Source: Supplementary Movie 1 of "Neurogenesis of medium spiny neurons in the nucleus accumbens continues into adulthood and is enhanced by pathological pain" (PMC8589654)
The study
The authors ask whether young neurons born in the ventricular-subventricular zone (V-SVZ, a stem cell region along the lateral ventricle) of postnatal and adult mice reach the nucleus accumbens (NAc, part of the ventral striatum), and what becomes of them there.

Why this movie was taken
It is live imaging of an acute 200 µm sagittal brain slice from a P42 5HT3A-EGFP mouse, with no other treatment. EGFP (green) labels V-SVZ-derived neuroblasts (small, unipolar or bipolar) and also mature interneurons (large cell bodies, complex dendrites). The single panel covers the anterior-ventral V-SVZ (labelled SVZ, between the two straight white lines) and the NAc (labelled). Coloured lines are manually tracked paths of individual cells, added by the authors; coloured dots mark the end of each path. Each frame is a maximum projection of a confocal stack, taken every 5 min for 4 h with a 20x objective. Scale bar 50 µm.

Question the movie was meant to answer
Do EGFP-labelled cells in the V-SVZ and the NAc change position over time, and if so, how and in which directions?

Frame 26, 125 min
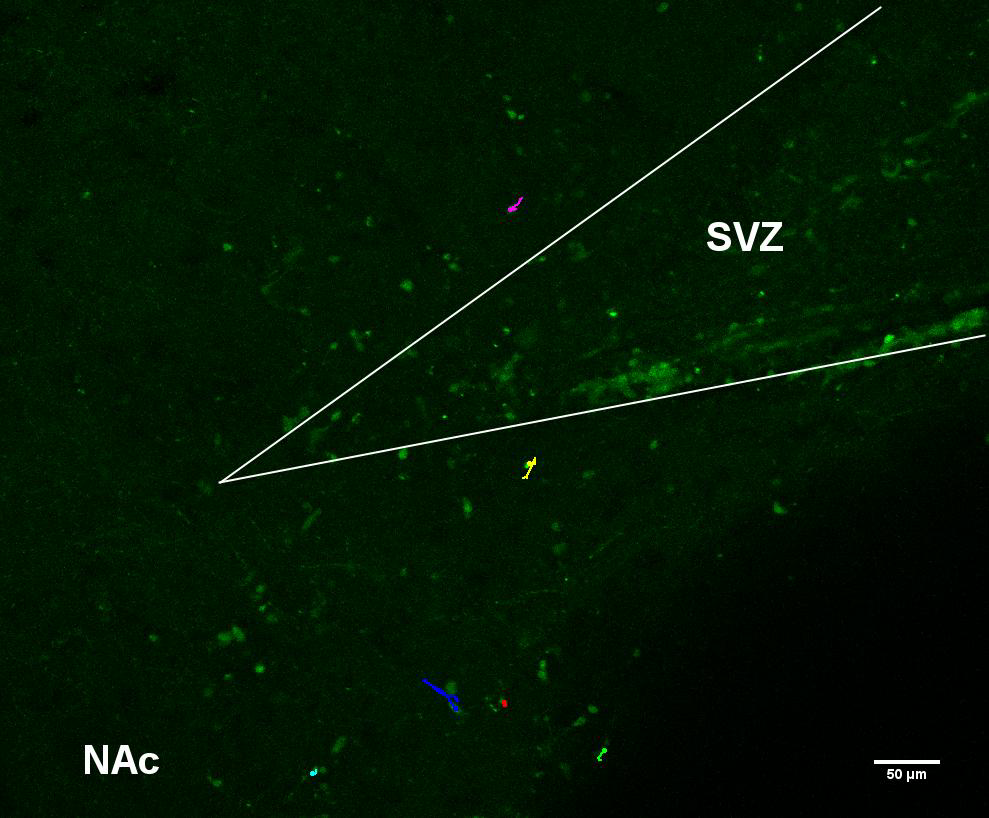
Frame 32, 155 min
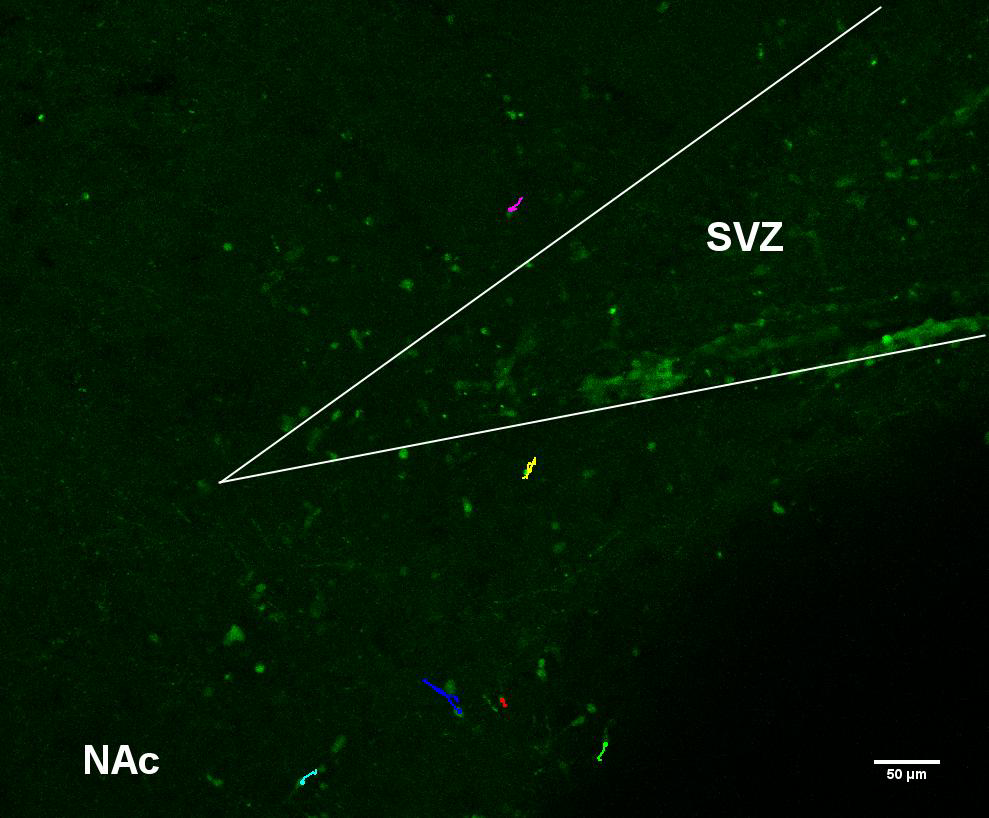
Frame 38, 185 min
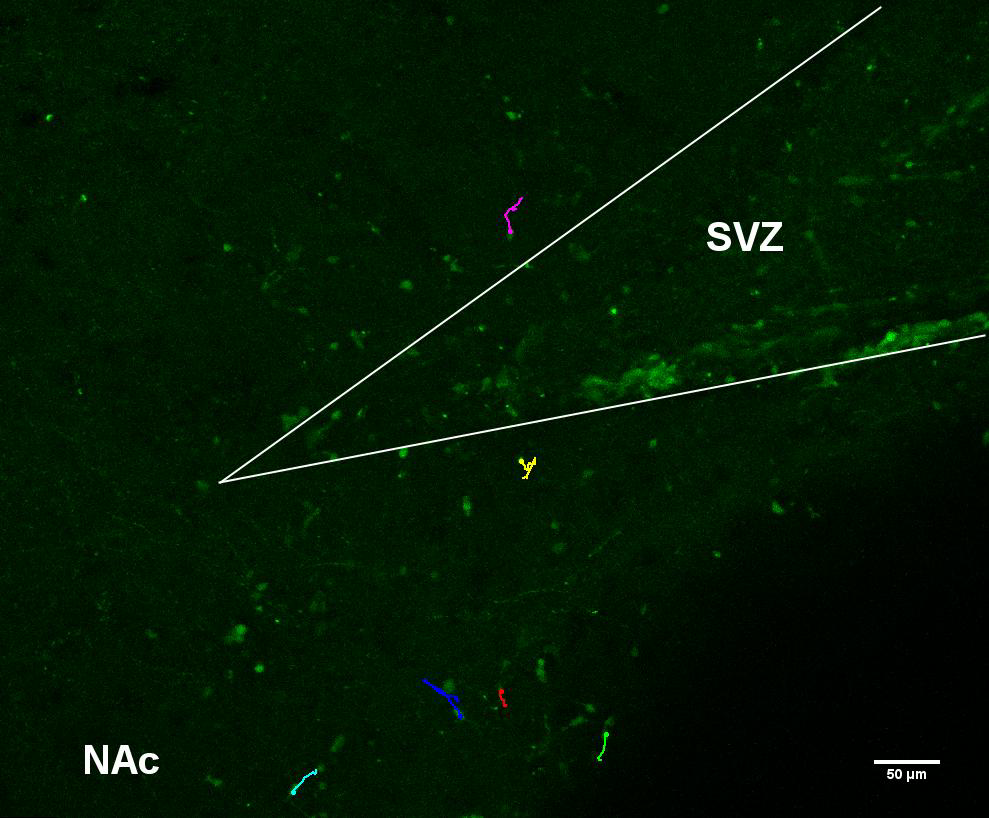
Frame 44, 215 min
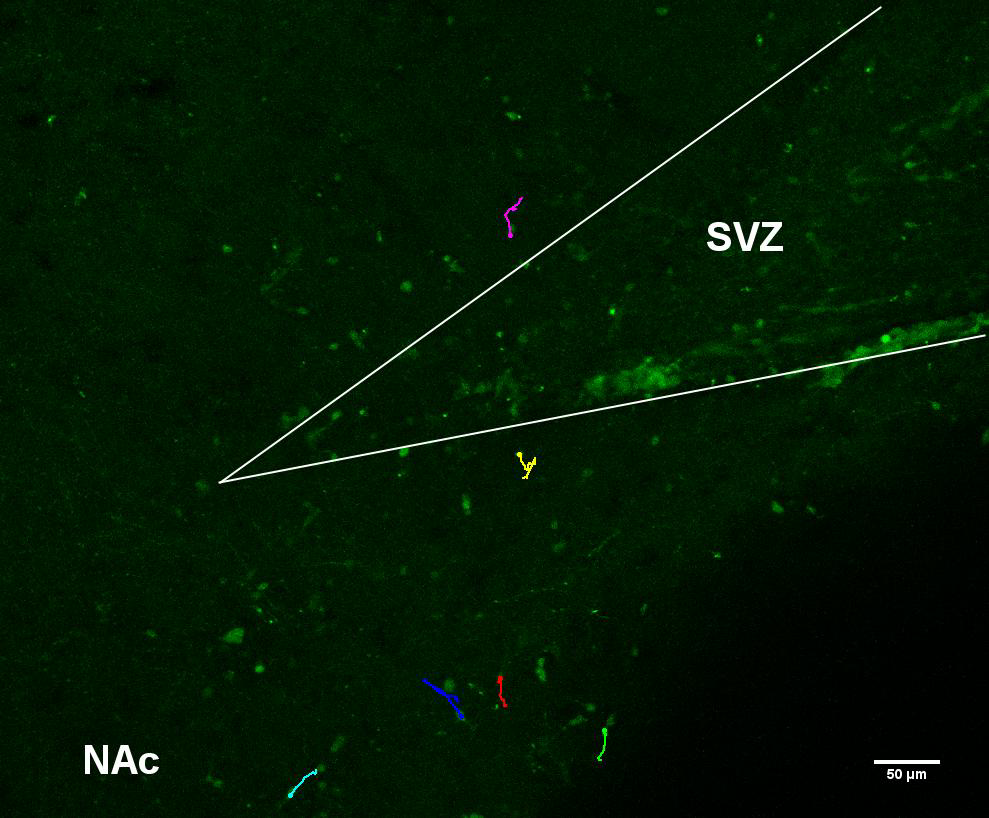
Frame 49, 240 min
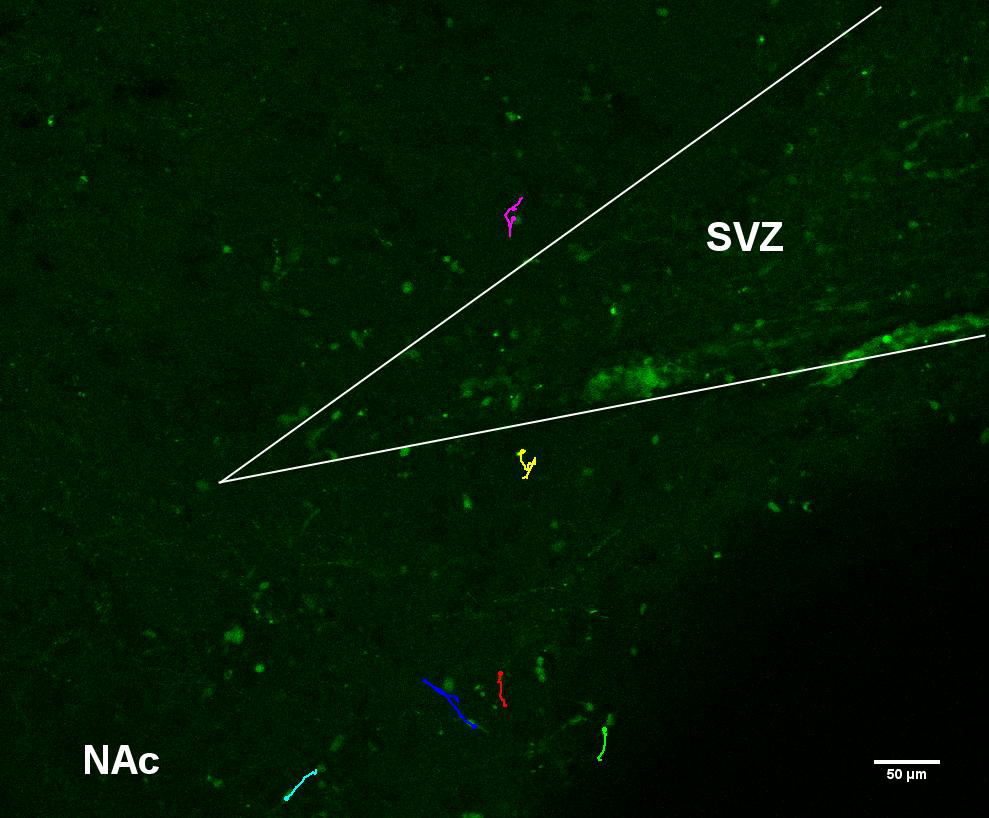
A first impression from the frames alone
Strand builds up behind one stationary bright cell, then extends past it across the border. Seen: from about 125 to 175 min the EGFP-positive strand becomes brighter, thicker and more continuous, and its dense part ends close to one bright round cell. Only thin signal lies anterior to that cell. From about 185-190 min the dense part extends past the cell, and by 205-215 min it forms a wedge over the drawn border. The bright cell moves only a few micrometres throughout. Established: V-SVZ neuroblasts migrate in chains and slide over one another. Inference: chain traffic may build up at a local obstacle or checkpoint and then be released as a group, so exit toward the ventral striatum would come in bursts and not as a steady trickle. The bright cell could be a plug, a signalling cell or a bystander. Depth projection and a focal shift could produce part of the brightening.

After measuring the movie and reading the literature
A dense packet of young neurons moves along
In one mouse brain slice, a dense stretch of young neurons appears to enter from the side of the main migration stream and move past a motionless bright cell, with no clear sign that this cell held them back; a slow tilt of the slice could explain part of it.

First, the limits. This is one event in one slice, seen in maximum projections. The tests that would decide its cause, z-resolved data and cell counts on each side of the bright cell, cannot be run here, and no other movie of the paper is a time-lapse.

The first reader saw a real change. The EGFP strand thickens upstream of a still bright cell, and signal beyond the cell climbs steeply after 185 min. The reading of it as a plug that opens is not supported. Half-rise times in all 13 strand bins run in order from the right edge, near 115 min, to the cell at 155 min, about 60-95 µm/h. So much of the 'build-up' is a dense front still arriving. It is past the cell about 20 min later, near the expected pace, and slows further on. At least one blob had already emerged past the cell at 65-90 min. Signal beside the cell does stay high until about 215 min, so a partial hold-up cannot be excluded.

Tilt or swelling of the slice is a stronger rival than I first thought. Background beside the strand rises 23% at the right end and not at the left, at about the time the front arrives, and 10 of 27 nearby spots brighten by more than a fifth, although the median spot is unchanged. The strand gains roughly ten times as many grey levels as the background, and one lump can be followed moving along it, so I still favour moving cells, at about 55%.

The anatomy also needs correcting. Figure 1d,e puts the rostral migratory stream on the right, so the front moves caudally and the reader's 'anterior' is reversed. In Figure 1e, the end frame, the authors' curved outline runs below the wedge: it has not left the V-SVZ. Tissue just below that part of the strand stays flat, so no exit is seen. Cells or processes were at the wedge site before the front came, so I withdraw the idea of a tip that was fixed throughout; the wedge is continuous and stable only from 180 min.

Chain migration in this zone is in the paper, and still cells among moving chains are known from PMC2780296; bypass of resting neuroblasts is cited in PMC7838331. What is left is the timing of one caudally moving front beside the accumbens. Whether it is a cohort, why it slows, and what the bright cell is remain untested. The authors' z-stacks from their six experiments would settle it.

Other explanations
1) Slice tilt, swelling or focus change bringing an oblique strand into the projection from the right edge. FOR: right-end background gain, drifting traces, 10 of 27 nearby spots brighter, a cell appearing in that corner from about frame 34, maximum projections only. AGAINST: median nearby spot unchanged, strand gain about ten times the background gain in grey levels, lumps move. About 30% as the main cause; some contribution is likely.
2) Plug and release at the bright cell. FOR: signal next to it stays high from about 150 to 215 min, front slows beyond, sharp gain beyond from 185. AGAINST: at least 1 earlier passage, no clear arrest at the cell, much of the 125-150 min 'build-up' is the front still arriving. Partial hold-up not excluded. About 10%.
3) Global gain, bleaching or registration: not the main cause (central cluster about +4%, target strand +19%). Under 5%.
4) Exit across a true border: contradicted by Fig 1e.

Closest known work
Nearest opened: PMC2780296 (keyword reading): in two-photon SVZ/RMS slices, motile neuroblasts move in chains while bright nestin-GFP and GFAP-GFP cells stay still. Same: still and moving labelled cells in one pathway. Differs: other reporters, no density front. PMC8589654 (source, opened): same slice, chain migration reported, no packet. PMC7838331 (review, keyword reading): saltatory movement; cites Hikita 2014, in which resting neuroblasts are indented so that moving ones pass. PMC12140228 (keyword reading): model and culture in which clusters stall and untangle. Hikita 2014 and Nam 2007 not opened. Left as new: only the timing of one caudally moving density front in the strand next to the NAc.

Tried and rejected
Withdrawn: my first claim that the wedge fills a tip fixed from 0 min. Connected-component tracking shows only small separate spots there early; one continuous wedge with a stable left limit (s 68-74) exists only from 180 min, growing from 149 to 372 µm². The back-fill slope is therefore not evidence that the packet stopped, since signal was already at the tip. Contiguous-threshold front tracking jumped; block matching was too noisy; one script failed and was rerun. Sharpness in nearby tiles shows no step, but falls slowly by about 20-25% in two of three tiles. The 28 bright EGFP spots of a check (median 0.94) were chosen early and so biased towards dimming; near-strand spots were rechosen early, mid and late. The white line hides 7 px. No search result described packets on this route, titles and abstracts only.

